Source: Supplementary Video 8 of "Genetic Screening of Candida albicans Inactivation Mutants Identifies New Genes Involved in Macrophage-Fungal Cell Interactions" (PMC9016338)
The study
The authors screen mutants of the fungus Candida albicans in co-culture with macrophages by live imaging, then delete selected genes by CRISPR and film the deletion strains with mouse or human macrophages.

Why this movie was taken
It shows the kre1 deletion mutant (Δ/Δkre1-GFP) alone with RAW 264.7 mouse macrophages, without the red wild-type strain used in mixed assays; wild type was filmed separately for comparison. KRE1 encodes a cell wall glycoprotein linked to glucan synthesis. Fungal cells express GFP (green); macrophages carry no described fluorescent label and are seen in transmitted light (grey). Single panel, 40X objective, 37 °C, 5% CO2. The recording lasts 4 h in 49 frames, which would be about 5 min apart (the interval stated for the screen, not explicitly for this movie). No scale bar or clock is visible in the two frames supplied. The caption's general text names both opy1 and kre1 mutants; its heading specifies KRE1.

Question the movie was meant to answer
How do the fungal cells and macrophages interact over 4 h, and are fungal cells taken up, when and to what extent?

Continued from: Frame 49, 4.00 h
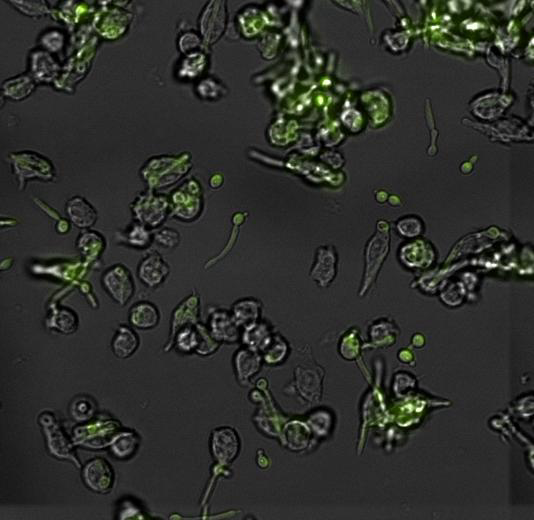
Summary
Macrophages find the fungus by crawling and probing, grip its wall, and probably drive actin-based membrane around it. The kre1-deleted fungus meanwhile switches from budding to hyphal growth. At 0.00 h rounded macrophages sat among GFP-filled yeasts, most of them free. From 0.17 to 0.50 h macrophages moved, some perhaps passively while still loosely attached, then spread and made contacts that often failed. Probable capture began around 0.83–1.00 h, when macrophages carried yeasts or rounded up around them. From then on, gripped prey often passed inside a macrophage outline within five to ten minutes, and some macrophages took several.

Possible germ tubes appeared on free yeasts at about 0.67 h and had clearly elongated by 1.00–1.33 h, so filamentation needed neither Kre1 nor engulfment. Macrophages also captured filamentous fungi, from the yeast end or, later, from the filament tip. From 1.58 h, GFP streaks in elongating macrophages suggested internal hyphae. By 4.00 h, fungus-laden macrophages, mixed clumps with projecting hyphae and free fungi coexisted. Rupture or killing was not demonstrated.

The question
The movie answers partly. Macrophages seek, touch, release, carry and apparently engulf the mutant. Uptake is unproven in the first half hour, likely from about 0.92–1.00 h, and continues through at least 3.08 h. The upper-right macrophage (0.83–1.33 h) and the macrophage below the upper-left chain (2.25–2.92 h) show the clearest sequences. By 2.50 h many macrophages hold GFP, while roughly a dozen budding or filamentous fungi are still clear of macrophages at 4.00 h, so uptake is substantial but incomplete. One transmitted-light plane cannot prove enclosure, and piling, changing numbers of cells in view and re-emerging yeasts prevent a reliable percentage. In the separately filmed wild-type field, germ tubes are likewise visible by about 1 h and fungus-laden, elongated macrophages follow, but almost no fungi lie clear of macrophages at 4 h. Clearance of the mutant may therefore be slower, yet two single fields that may differ in cell density cannot establish this.

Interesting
1. Macrophages become spindle-shaped along GFP streaks (1.58–4.00 h). One rounds up at 2.92 h but is pointed again by 3.00 h and stays tapered to 4.00 h. Internal hyphae may stretch them, and some macrophages may briefly fold the hypha back, as described in other work [PMC8053999]. The shape change is clear and its cause moderately likely. Membrane and actin markers in three dimensions, plus a yeast-locked mutant, would test it.

2. Some budding yeasts remain outside after macrophage contact, notably right of centre (2.33–2.42 h and 3.92–4.00 h), while nearby filamentous fungi are held. Wall exposure may vary between cells, or grip may fail by chance. Release is fairly certain, selectivity is not. In other work, kre1 deletion shortened β-1,6-glucan chains without changing overall wall composition [PMC11620752]. Staining exposed glucan and mannan before tracking contacts, in mutant and wild type, would help.

3. GFP dims in growing fungi from about 0.8 h onward. A free germ-tube-bearing yeast near the left edge lost roughly three quarters of its signal by 3.42 h, whereas a free yeast right of centre that formed no hypha lost only about a quarter from 1.00 to 3.83 h. Both were lit alike, so bleaching alone is unlikely, and dilution as hyphae grow is the better explanation, though focus and expression could contribute. Dimness does not show killing. Fungus-only controls, a viability dye and a pH-insensitive second reporter could separate these.

